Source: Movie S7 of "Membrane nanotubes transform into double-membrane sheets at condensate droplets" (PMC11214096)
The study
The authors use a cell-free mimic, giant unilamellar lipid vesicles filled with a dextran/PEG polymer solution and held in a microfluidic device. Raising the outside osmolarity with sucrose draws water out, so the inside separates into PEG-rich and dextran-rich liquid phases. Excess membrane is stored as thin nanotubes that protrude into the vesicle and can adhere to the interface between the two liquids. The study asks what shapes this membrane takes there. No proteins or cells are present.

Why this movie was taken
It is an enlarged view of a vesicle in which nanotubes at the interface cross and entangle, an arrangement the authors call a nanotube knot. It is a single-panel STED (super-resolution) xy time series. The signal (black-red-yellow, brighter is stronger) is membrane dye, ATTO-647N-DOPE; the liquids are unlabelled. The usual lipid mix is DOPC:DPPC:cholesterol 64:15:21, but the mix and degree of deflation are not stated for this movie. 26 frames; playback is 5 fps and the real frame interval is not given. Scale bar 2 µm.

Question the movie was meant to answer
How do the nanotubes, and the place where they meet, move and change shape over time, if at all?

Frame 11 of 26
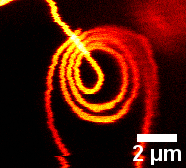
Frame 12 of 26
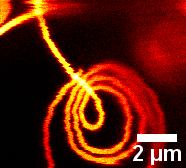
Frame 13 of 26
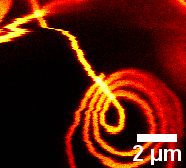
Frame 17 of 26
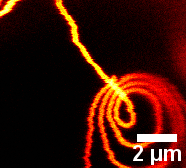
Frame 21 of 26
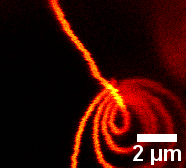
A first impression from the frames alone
The knot looks like one tube wound about four times in the same sense, with its inner end leading out across every turn. Seen: the lead strand continues through the junction as the teardrop's far arm. Each loop's near arm lines up across the strand with the next larger loop's far arm, and the outermost near arm lines up with a spur about 0.4 µm long. This describes an ordered spiral rather than a random tangle. Established: a fluid bilayer tube cannot store lasting twist in its lipids, so elastic twist as in a supercoiled rod is an unlikely cause. Inference: same-sense turns need another source, such as a swirling flow at the interface, a growing tip that circles, or tube fed onto the interface so that it piles up like a coiling rope. If the lead lies wholly above or below all the turns, the 'knot' may not be topologically knotted and could be pulled out freely.

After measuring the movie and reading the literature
Membrane "knot" looks like one wound tube
In one artificial vesicle, a tangle of thin membrane tubes traces out in flat view as one tube wound about four times in the same direction, with its inner end leading back out across the turns, although which strand lies on top at each crossing cannot be seen.

The decisive test cannot be run: which strand lies on top at each crossing is not given by an xy scan. What follows concerns the path in projection, in one vesicle.

A nanotube knot is a place where membrane tubes on the interface between two liquids cross and seem to lock. The first reader proposed that this one is a single tube wound about four times in one sense, with its inner end leading out across every turn.

The projected path fits. With the image straightened along the lead, at least four arms leave on the near side in 22 of 22 frames tested. Three far arms and a short spur lie opposite them in 14 of 22, and in 12 of 13 within frames 9-22. The eight failures have fewer visible far arms, on a side that is often blurred. Where matching works, each loop joins the next larger one and the outermost meets the spur, an offset that separate closed rings would not give. The lead drops through the stack to become the innermost loop.

Some measurements are weaker or go against this. Beads on the lead number four in 7 of 9 frames, and some are barely separated. Their brightness resembles an ordinary crossing in frame 14 but exceeds it in frame 12, and the outermost bead is the brightest wherever it resolves. A second tube, a fork or a true hitch there is not excluded. The teardrop's hole shrinks from 738 to 150 pixels between frames 5 and 19, but the other inner turns shrink too and the outermost does not steadily grow, so slipping between turns is not shown.

The cause is untested, because the coil is complete at frame 1. In S4 a tip grows beside its own older tube, and S3 begins with an inward curl. These are one case by legend, judged by eye, and the S3 curl may touch itself or fork. The paper also describes tubes wrapping droplets that settle on the interface, which could leave a spool. Rope coiling and flow remain possible; elastic twist is unlikely in a fluid bilayer.

The source paper shows this coil in Fig. 5H and says the tubes there knot with themselves. I found no account of its winding sense or crossing order in the passages read. Spirals from coiling filaments are known in a polymer two-phase system without membrane. The four-turn form appears in 0 of 5 other movies, three of which cannot test it. This is a clearer description of a published object, with one open question: whether this 'knot' is knotted.

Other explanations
(a) Closed rings pinned on one strand: about 5%. Against: far arms are offset by one loop and the outermost near arm meets only a spur (14 of 22 frames).
(b) Two or more tubes, or branches fused at the beads: about 12%. For: crossings unresolved, both outer ends lost from view, beads in frame 12 brighter than the ordinary crossing. Against: ordered four-way matching.
(c) Scan jumps, drift or focus: under 3%. Against: same near-arm count in 22 of 22 frames as the knot crosses the field.
(d) A true hitch or a folded-back tip at the outermost bead: cannot be excluded, perhaps 25%, and compatible with the spiral. For: that bead is always the brightest where resolved. The spur may also be tube rising out of focus.
Causes, all untested here: (e) rope-like buckling of fed tube, about 20%; known for other filaments, no feeding seen. (f) Swirling flow, about 15%; no tracer. (g) Elastic supercoiling, under 5%; a fluid bilayer tube should not hold lasting twist (established knowledge).

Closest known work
Nearest: PMC11214096 (source, opened): same object, one tube knotting with itself is stated. Left as new: the loop-to-loop matching, the same-sense order, and the question of whether it is knotted at all, in one example. 
PMC9684484 (opened by keyword): a liquid filament in a PEG-dextran system coils into same-sense spirals, clockwise or anticlockwise about equally; much larger scale, no membrane. 
PMC10962939 (opened by keyword): rope coiling of elastic microfibres; similar mechanism class, not fluid membrane. 
PMC6465328 (review, opened by keyword): nanotubes adhering to the liquid interface; no match for coil, spiral, knot, crossing or entangl. 
PMC6081385 (not opened; abstract opening only): inward nanotubes in deflated vesicles. The 2016 nanotube-pattern paper cited in the review was not found in the open collection, so its images were not checked.

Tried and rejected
Counting tubes at beads by adding brightness: colour scale not known to be linear, and the ordinary crossing agreed in frame 14 but not in frame 12. Full matching in 3-6, 8, 21, 25, 26: fewer than four far-side arms found. Slip of tube between turns: the three inner turns shrink but the outermost does not steadily grow in frames 4-10, and it leaves the field afterwards, so length could not be balanced; focus or tilt may contribute. Handedness across vesicles: one traceable coil. S5 and S6 as repeats: crops of about 4 µm cut the loops. S3 as a clean crossing-free coil: its inner ring looks closed with a side spike in frames 1-251, which may be self-contact or a fork, so it is only a loose comparison.

